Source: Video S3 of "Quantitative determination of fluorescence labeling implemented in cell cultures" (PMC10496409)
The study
The authors develop a way to measure what fraction of a target molecule carries a fluorescent dye, using two labeling reactions in sequence. They test it on the membrane receptor TrkA, fused to a short S6 tag to which the enzyme Sfp covalently attaches dyes supplied as CoA conjugates.

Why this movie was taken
It is an example of labeling one receptor with two dyes in the same reaction. Living SH-SY5Y cells transfected with S6-TrkA were incubated for 5 min with 200 nM Atto 488, 100 nM Atto 565, Sfp (20 µM in the text; the caption prints mM) and 10 mM MgCl2, then washed. The same field is shown in two channels recorded simultaneously by TIRF, which images the basal membrane: Atto 488 left, Atto 565 right, both in gray. Spots are dye, on receptors or stuck nonspecifically to glass or cells. The medium contained additives to limit photobleaching. 100 frames, typically 56 ms apart (about 5.5 s). Scale bar 5 µm.

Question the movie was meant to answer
Can individual labeled receptors be seen and followed in each channel, and how do the two channels compare in spot number, brightness and movement?

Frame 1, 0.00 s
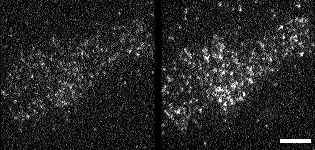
TrkA is the receptor for nerve growth factor: it spans the plasma membrane, drifts in it by diffusion, and signals as a dimer when ligand binds. Here SH-SY5Y neuroblastoma cells carry TrkA with an S6 tag on its extracellular side. Sfp, which needs Mg2+, transfers the dye-bearing phosphopantetheine arm of CoA onto a serine in that tag. Each tag accepts one arm, so the two dyes compete: a single receptor should carry Atto 488, Atto 565 or nothing, and only receptors in a complex or unresolved neighbours should show both. CoA conjugates cross membranes poorly, so labeling should mark mainly receptors that were at the surface. No added ligand is mentioned, so movement should probably reflect largely resting receptors.

At the start, labeled molecules already populate the basal membrane, tracing the same broad, oblique cell footprint in both channels. Atto 565 spots are brighter and easier to separate, although supplied at half the concentration; Atto 488 spots barely exceed noise. Dye, optics and display could contribute, so this is not yet a receptor ratio. Atto 565 crowds toward one cell margin, where receptors overlap or cluster, or the membrane lies closer to the glass. Sparse spots beyond the cell are probably dye stuck to glass. Mobility cannot be judged yet.

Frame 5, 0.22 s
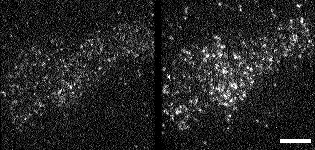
Labeled TrkA is moving within the basal membrane while the cell stays put. In the Atto 565 channel the spots across the footprint rearrange from one frame to the next, whereas several spots beyond the cell edge hold their positions. That contrast argues against stage drift and supports the earlier reading that the off-cell spots are dye stuck to glass.

Membrane receptors of this type often diffuse at about 0.1–0.3 µm²/s in other cells, which predicts typical displacements of roughly 0.3–0.5 µm over 0.22 s, enough to scramble a crowded pattern. Some of the change is probably noise or blinking, and where receptors crowd, neighbours can be confused. The dense margin keeps its place as its spots reshuffle, so it is not one rigid cluster.

Atto 488 spots also change within the same footprint, but most are too faint to link, so their mobility cannot yet be compared. Neither channel shows clear bleaching.

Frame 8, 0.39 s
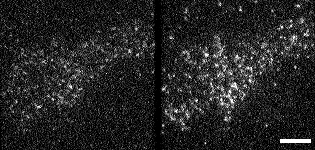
TrkA mobility in the basal membrane now looks mixed. Many Atto 565 spots rearrange at every 56 ms step, but a few inside the footprint hold their place. One at the dense margin and one above it stay within roughly 0.2 µm for the whole 0.17 s, while free diffusion at the rates quoted earlier would typically give about 0.25–0.45 µm. They could be receptors held by clathrin-coated pits or the cortical cytoskeleton, or dye stuck under the cell. A short pause can also happen by chance, and in a crowd one receptor may replace another.

Stuck spots beyond the cell persist in both channels, in similar numbers but at different places, so each dye adheres to the glass on its own. Some spots of either dye on the cell may therefore not report TrkA. Atto 488 still outlines the cell, and most of its spots flicker too near noise to follow, but one bright spot in the dense region already keeps its place. The footprint is unchanged.

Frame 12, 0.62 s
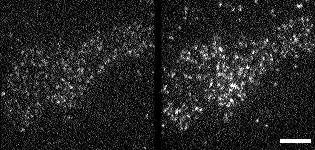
TrkA in the basal membrane keeps exchanging neighbours, but the dense margin holds at least two places that outlast this reshuffling. In the Atto 565 channel a bright patch there, about 1 µm across, stays put for the full 0.23 s while its internal pattern changes at almost every step. It is wider than a single-molecule spot, so it is probably several receptors close together. No trap is needed for that: at the diffusion rates quoted earlier, a chance crowd of this width would take roughly 0.2–0.6 s to disperse. A second, more compact spot nearer the edge has stayed in one place since the start, which better fits one anchored receptor or stuck dye.

Beyond the cell margin, an Atto 565 spot that was weak at 0.39 s is bright at 0.62 s, having flickered at the same place in between. Fluctuating emission of stuck dye would explain this, so appearance alone cannot be read as TrkA arriving.

The brightest steady Atto 488 spot lies within about 0.3 µm of the position matching the Atto 565 patch. Both dyes probably mark receptors there, but spots this close need not share a complex.

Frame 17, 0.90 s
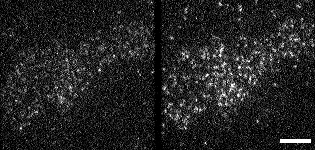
The crowded site at the dense margin loosens for a moment but is not emptied. In the Atto 565 channel the bright patch stays compact through 0.73 s, spreads over a wider area by 0.78 s, and leaves a small, bright spot at the same place at 0.90 s. Mobile receptors drifting away from one that stays put would explain this, and blinking of a few dyes could contribute. The compact spot near the edge dims after 0.67 s but keeps its place, as a fluctuating emitter would, so it gives no sign of escape.

Near the opposite cell margin, groups of labeled TrkA, each roughly 1–1.5 µm wide, keep their places for the full 0.28 s while their internal patterns change. Membrane contact or a cortical corral could hold a group, but freely diffusing receptors would also take several tenths of a second to disperse from an area this wide.

The bright Atto 488 spot in the dense region also stays put, a candidate for a held receptor or stuck dye. Both channels have lost roughly 8% of their cell signal since the start, so bleaching has begun slowly.

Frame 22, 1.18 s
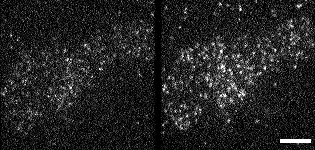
TrkA keeps exchanging around a crowded site near the dense margin that stays occupied. In the Atto 565 channel the small spot left there at 0.90 s brightens and broadens by 0.95–1.01 s, weakens at 1.06 s, then a patch is visible again at 1.12 s within about 0.3 µm. A spot can be found there in almost every frame, so one held emitter with mobile receptors passing close by explains the changes without the site emptying. A second site, deeper in the footprint, has been steadily occupied since about 0.9 s, is bright at 1.06 s and persists to 1.18 s.

The groups at the opposite margin also remain while their internal patterns change. Locally favoured membrane is possible, but in a crowd this dense mobile receptors often meet again in the same place by chance.

Atto 488 stays concentrated around the dense margin, and its bright spot there does not move. That is consistent with the two dyes sampling the same receptor population, but cannot show shared complexes. Both channels are now about 10% dimmer than at the start, so bleaching is gradual rather than absent.

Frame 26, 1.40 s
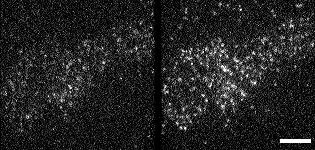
TrkA remains mostly mobile, but some emitters among it are clearly held. In the Atto 565 channel the dense-margin patch spreads at 1.23 s, tightens by 1.29 s and resolves into two spots at 1.34 s, yet keeps its place throughout. The deeper site also persists and is bright again at 1.40 s. Beside it, a compact spot stays within about 0.2 µm in all five frames, as it has since the start, far longer than a freely diffusing receptor would stay. Close to the cell edge two spots less than 1 µm apart part company: the one that first appeared at about 0.56 s is gone after 1.29 s, while its neighbour, present from the first frame, holds on. The loss without drift fits a bleached or dark dye at least as well as release.

Coated pits or cortical corrals could hold such receptors, and dye stuck under the cell would look the same. Atto 488 still concentrates near the dense margin. Enrichment of both dyes there favours receptor density or close glass contact over sticking of one dye.

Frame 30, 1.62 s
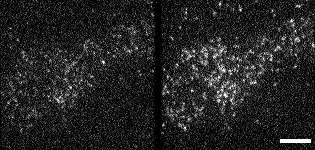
TrkA's held spots fluctuate in brightness while their places do not change. In the Atto 565 channel, the spot near the cell edge, in place since the start, stays within about 0.3 µm through 1.57 s and is nearly lost at 1.62 s. It weakens without moving, which fits a dye in a dark spell better than a receptor diffusing away, although one frame cannot decide. Inside the dense margin one focus keeps its place in all five frames and is brightest at 1.62 s, while its neighbours rearrange around it. The deeper site stretches along the membrane by 1.51 s and is weaker by 1.62 s without moving away; it contains two fixed spots about 0.7 µm apart, so unequal flicker or a passing receptor could draw it out.

An Atto 488 spot at the cell margin recurs at one position and stands out at 1.62 s, and another in the dense region has not moved since the start, making both candidates for held receptors or stuck dye. Most mobile Atto 488 receptors are still hard to follow by eye. Off-cell spots persist, and the cell signal has fallen by about 10% for Atto 565 and 13% for Atto 488.

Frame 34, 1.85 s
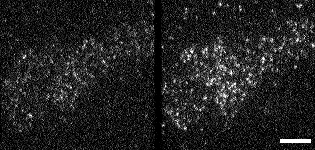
TrkA stays largely mobile, but the dense margin shows two separate Atto 565 foci, about 1.4 µm apart, that can be recognised in all five frames while spots around them rearrange. Their brightness varies. Small, separate holding sites, such as coated pits or cortical corrals, fit this better than one large trap, though stuck dye and chance crowding are still possible over so short a time.

On the cell-interior side of this region, an apparent shift of about 0.5 µm after 1.73 s is probably not a slow receptor. Two spots about 0.7 µm apart both keep their places there, and their changing relative brightness moves the apparent centre. The spot near the cell edge that had almost vanished at 1.62 s is distinct again at the same place by 1.73 s, so its loss was a fluctuation in emission, not escape.

The Atto 488 marginal spot dims after 1.68 s and is again distinct at the same position at 1.85 s, favouring an intermittently emitting fixed dye or held receptor. Both channels are roughly 11–12% dimmer than at the start.

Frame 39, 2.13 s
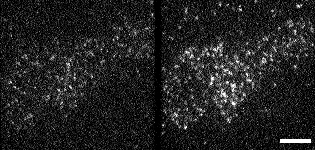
TrkA keeps exchanging neighbours around fixed crowded sites. In the Atto 565 channel two dense-margin patches, now about 2 µm apart, stay recognisable in all six frames. One breaks into several spots at 2.07 s and is compact again at 2.13 s, which fits several receptors moving around a held one better than a single stuck dye. On the cell-interior side, the pair of fixed spots about 0.7 µm apart persists and often merges into one drawn-out shape along the membrane. Corrals, coated pits and close glass contact all remain possible for the crowded patches, as do chance encounters in a dense population.

The marginal Atto 488 spot stays put, is strong through 1.96 s, then fades by 2.13 s, as expected of a held emitter that blinks or bleaches. It lies near the position matching the Atto 565 group at the opposite margin. Receptors of both dyes may be held there, but the channels register only to about 0.3 µm and shared complexes cannot be inferred. The bright Atto 488 spot in the dense region remains in place. The footprint and off-cell spots persist.

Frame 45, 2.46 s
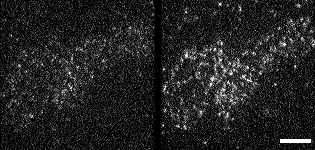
TrkA in the dense margin becomes more evenly spread, while other places keep their spots. In the Atto 565 channel, three foci roughly 2 µm apart stay recognisable there through 2.29 s. The one nearest the edge loses definition by 2.35 s, and by 2.41–2.46 s mostly weaker, scattered spots fill the region, though individual held spots can still be found among them. Mobile receptors spreading out from a chance crowd would produce this, as would receptors leaving shallow traps or a few held dyes going dark. The region keeps its share of the cell's signal, so its receptors are rearranged rather than lost.

The interior pair of fixed spots remains, often as two adjoining spots, and weakens only at 2.46 s. The opposite-margin group also persists, as do several off-cell spots, arguing against defocus as the cause of the local change; bleaching is too gradual to act within 0.1 s.

Atto 488 still favours the dense-margin region, where its bright spot holds, but the bright marginal spot does not clearly return.

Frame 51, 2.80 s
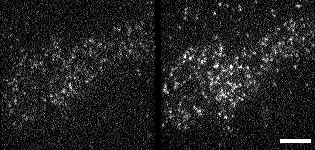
TrkA regathers at the dense margin after the even spread at 2.46 s. In the Atto 565 channel one focus stands out again by 2.52 s, is compact at 2.63 s and stays within about 0.5 µm through 2.80 s while its shape changes. Held spots lie at and beside this place, so mobile receptors crowding around them would give this picture; a corral, coated pit or close glass contact remains possible.

A new held spot now stands in almost dark membrane below the dense margin. Nothing was there until it appeared abruptly at 2.46 s, and it keeps its place through 2.80 s, fading briefly at 2.63–2.69 s. A receptor that arrived and was caught, a dye leaving a dark state, or dye landing from solution would all fit.

A spot toward the edge stays put from 2.52 to 2.69 s, then disappears by 2.74 s, through escape or a dark dye. In the sparser membrane beyond the dense margin, a spot, sometimes elongated or doubled, recurs within about 0.5 µm, as a confined receptor or pair might.

The bright Atto 488 spot in the dense region still holds its place to within about 0.1 µm.

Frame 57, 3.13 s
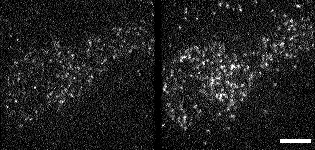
Held and mobile TrkA now sit side by side. In the Atto 565 channel, a spot on the cell-interior side of the dense margin stays within about 0.35 µm in all seven frames (0.33 s), where free diffusion at the rates quoted earlier would typically give 0.4–0.6 µm. A neighbour about 1.2 µm away is clear at 2.85 s and from 2.97 to 3.08 s, but weak at 2.91 s and not distinct at 3.13 s. Two confined receptors, one blinking, would fit, as would stuck dye.

The dense-margin focus is compact and brightest at 2.91 s, then breaks into weaker spots within about 0.5 µm. This again suggests a held spot whose neighbours come and go.

Nearer the edge, a spot held until 2.97 s is replaced at 3.02 s by one almost 1 µm away. Diffusion would rarely carry a receptor that far in 56 ms, so this is probably a different molecule.

Atto 488 still favours the dense margin. Its bright spot there has stayed within about 0.1 µm since the start, and a few others hold too, so slow Atto 488 receptors or stuck dye can be followed although the mobile ones mostly cannot.

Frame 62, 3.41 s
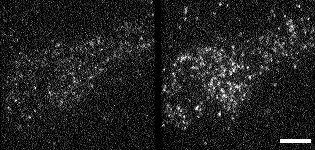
TrkA shows two kinds of persistence: crowded places where spots come and go, and single spots that barely move. In the Atto 565 channel, the spot below the dense margin, in place since 2.46 s, brightens by 3.30 s and shifts by no more than about 0.1 µm in 0.28 s, when free diffusion would typically give 0.3–0.6 µm. That suggests tight anchoring, as in a coated pit, or stuck dye. Another, further along that edge, stretches or doubles within about 0.3 µm and is bright at 3.41 s, better fitting a confined receptor or a pair.

The dense-margin focus spreads out at 3.25 s, regathers by 3.36 s and weakens again. At the opposite margin, a chain of spots roughly 2 µm long keeps its place as its beads change, as receptors exchanging along a membrane contact or cortical boundary might.

Single dyes are being lost. A bright, steady off-cell Atto 565 spot disappears in one frame at 3.36 s, and the bright Atto 488 spot in the dense region, steady for some 3 s, drops to about a quarter of its brightness by 3.25 s. Loss without drift fits bleaching or a long dark state; for the Atto 488 spot, departure of a receptor is also possible.

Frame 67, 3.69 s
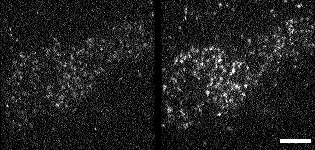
TrkA's favoured sites differ in how firmly they hold receptors. In the Atto 565 channel, the spot below the dense margin still stays within about 0.2 µm, now for roughly 1.2 s since it appeared at 2.46 s. It dims and rebrightens in place, so it is probably a tightly anchored receptor or stuck dye with fluctuating emission. The looser neighbour along that edge weakens by 3.64–3.69 s, through escape or a dark dye.

Deeper in the footprint, an elongated group about 1.5–2 µm long is clear from 3.47 s and stays put through 3.69 s while its internal pattern changes. Nearer the edge, another crowded site draws out at 3.64 s and contracts again. Both fit several receptors close together better than one moving molecule; a membrane contact or cortical barrier could line them up, but over a few tenths of a second chance crowding could too. The opposite-margin chain also persists.

An Atto 488 spot recurs near the cell edge from 3.47 s within roughly 0.7 µm, consistent with a slow receptor, but noise could mimic this. A few other Atto 488 spots in the footprint keep their places more tightly.

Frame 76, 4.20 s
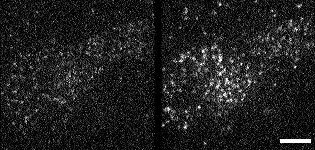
TrkA disperses from several crowded sites in the dense margin, which again becomes more evenly filled, as at 2.46 s. In the Atto 565 channel, the elongated deeper group and a nearby pair of spots toward the cell edge stay recognisable until 3.92 s, then give way to scattered spots by 4.03 s. Mobile receptors drifting apart would explain this, as would several dyes going dark. Bleaching has by now removed roughly a fifth of the Atto 565 signal and a quarter of the Atto 488 signal since the start, but too gradually to clear these sites in 0.1 s.

The tightly held spot below this region drops to about half its brightness around 3.92 s and stays in place, now held for about 1.7 s. That fits loss of one of two dyes, or a change in one dye's emission, better than release.

At the opposite margin, labeled TrkA briefly lines a curved stretch about 9 µm long at 3.86 s; most of it then breaks up, while the chain at one end persists. Receptors may revisit that contact or cortical boundary, but so short-lived an alignment could be chance. Most mobile Atto 488 spots remain too faint to follow by eye.

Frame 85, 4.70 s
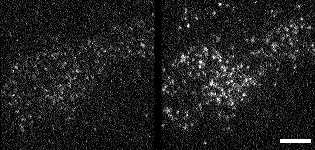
TrkA stays widely spread through the dense margin, yet several spots remain firmly held among the mobile ones. In the Atto 565 channel, a compact spot at the outer side of this region stays within about 0.1 µm from 4.36 to 4.70 s, where free diffusion at the rates quoted earlier would typically give 0.4–0.6 µm. A spot has held this same place since the first frame. At least three others, on the interior side and within the region, also keep the places they have held for several seconds. Receptors anchored in coated pits, or dye stuck under the cell, would do this.

At the opposite margin, one end of the chain keeps its place within about 0.3 µm for the full half second. A patch about 1 µm wide, just inward of it, also persists, changing shape and peaking near 4.53 s. Its changing pattern better fits several receptors sharing a stretch of membrane, confined or crowded there by chance.

A spot below the dense margin is bright until 4.25 s, then dims without drifting, as a fluctuating or partly bleached dye would. Atto 488 gives few tracks by eye apart from several stationary spots.

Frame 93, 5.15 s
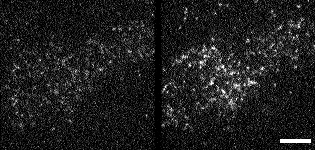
Held spots last through this half second while the crowd between them reshuffles. In the Atto 565 channel, two foci about 6 µm apart stay recognisable: the inner one within roughly 0.3 µm, stretching at 5.09 s, and the outer within about 0.5 µm, most compact at 4.98–5.09 s. The inner one stands where a spot has stayed since the start of the movie, so it is an anchored emitter with neighbours passing close by. The outer one, weak at first, changes shape more, as receptors exchanging or jostling in a crowded place might.

The compact outer spot, likewise in place since the start, moves no more than about 0.1 µm through 4.98 s and dims to about half at 5.09–5.15 s. Weakening without drift fits fluctuating emission or bleaching better than release; an off-cell spot likewise vanishes by 4.87 s while its neighbours persist.

The opposite-margin chain remains. Atto 488 still outlines the cell, with a few stationary spots and no mobile tracks that can be trusted by eye.

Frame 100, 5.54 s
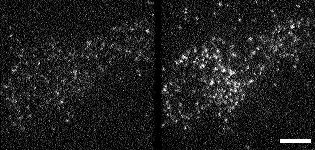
TrkA ends the movie as it began: a mobile crowd around a minority of spots that hold their places. In the Atto 565 channel, the inner of the two foci stays within about 0.2 µm and has been there for the full 5.5 s; an anchored receptor or stuck dye fits best. The compact outer spot is bright again at its old place, so it had dimmed rather than left, and the outer focus keeps its place to the end. Between the two foci, a long-held spot brightens from 5.37 s as part of a short oblique row, which receptors gathering along a cortical boundary, or a chance alignment, could give.

One Atto 488 spot in the dense region stands out from 5.20 to 5.48 s within about 0.2 µm, near the position matching that row, and another has held for more than 2 s. Neither shows a shared complex.

The populated footprint hides gradual bleaching: Atto 565 has lost about a quarter and Atto 488 about a third of its cell signal. Over the whole movie the moving spots of both dyes spread at about 0.12 µm²/s, while off-cell spots do not spread at all. The two labels therefore report similarly mobile TrkA, although Atto 565 is easier to see.

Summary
TrkA carries its S6 tag outside the cell, where Sfp attaches one dye per tag, so the spots seen by TIRF mainly report receptors that were at the surface. Through all 5.5 s they populate a stable basal footprint, densest toward one margin for both dyes. Most are mobile: the moving spots of Atto 488 and Atto 565 both spread at about 0.12 µm²/s, close to resting MET in HeLa cells (0.13–0.20 µm²/s; PMC5586345), while off-cell spots stay fixed.

Among them a minority does not move. About 50 Atto 565 spots on the cell hold one place for at least 1.4 s and about ten for nearly the whole movie; a purely mobile crowd of this density would give almost none. Pauses under half a second, and patches about 1 µm wide that loosen and refill (0.90–1.18 s, 2.46–2.80 s), are expected from chance crowding and need no trap. Anchored receptors or stuck dye could explain the held spots. Both dyes bleach gradually. The movie shows no signaling, internalization or dimerization.

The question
Yes for many spots, with limits. By eye, held spots can be followed in both channels (Atto 565 for up to 5.5 s; one Atto 488 spot from 0 to about 3.1 s), while mobile receptors lose identity in the crowd. The authors' companion videos reconstruct tracks in both channels. Against equal noise thresholds Atto 565 gives more spots (about 0.68 against 0.47 per µm² at the start; 0.59 against 0.33 at the end), and they stand out more, despite half the dye concentration. Detection differs, so this is not a receptor ratio. Mobility is indistinguishable. Cell signal falls by about 24% for Atto 565 and 31% for Atto 488.

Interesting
1. Some spots are firmly held: one appears abruptly in dark membrane below the dense margin at 2.46 s and stays to the end. In other cells EGFR switches between mobile and immobile states lasting about 0.5–1 s and can collect in clathrin-coated pits without ligand (PMC4648588). Confidence is high for holding, low for mechanism. Clathrin and actin markers would test it.

2. Spots appear to move together in the two channels, but stuck Atto 488 spots beyond the cell show a copy of about 12% brightness at the matching place in the Atto 565 channel, and not the reverse. Leakage could therefore explain most apparent partners. Confidence is high for leakage; whether true TrkA pairs exist is open. A cell labeled with Atto 488 alone would allow subtraction.

3. Both dyes stick to glass. Atto 565 spots held for at least 1.4 s have a density of about 0.07 per µm² off the cell against 0.24 on it, so stuck dye could account for around a third of the held spots if it adheres equally beneath the cell. Confidence is moderate. Untransfected cells and no-Sfp controls would measure this.

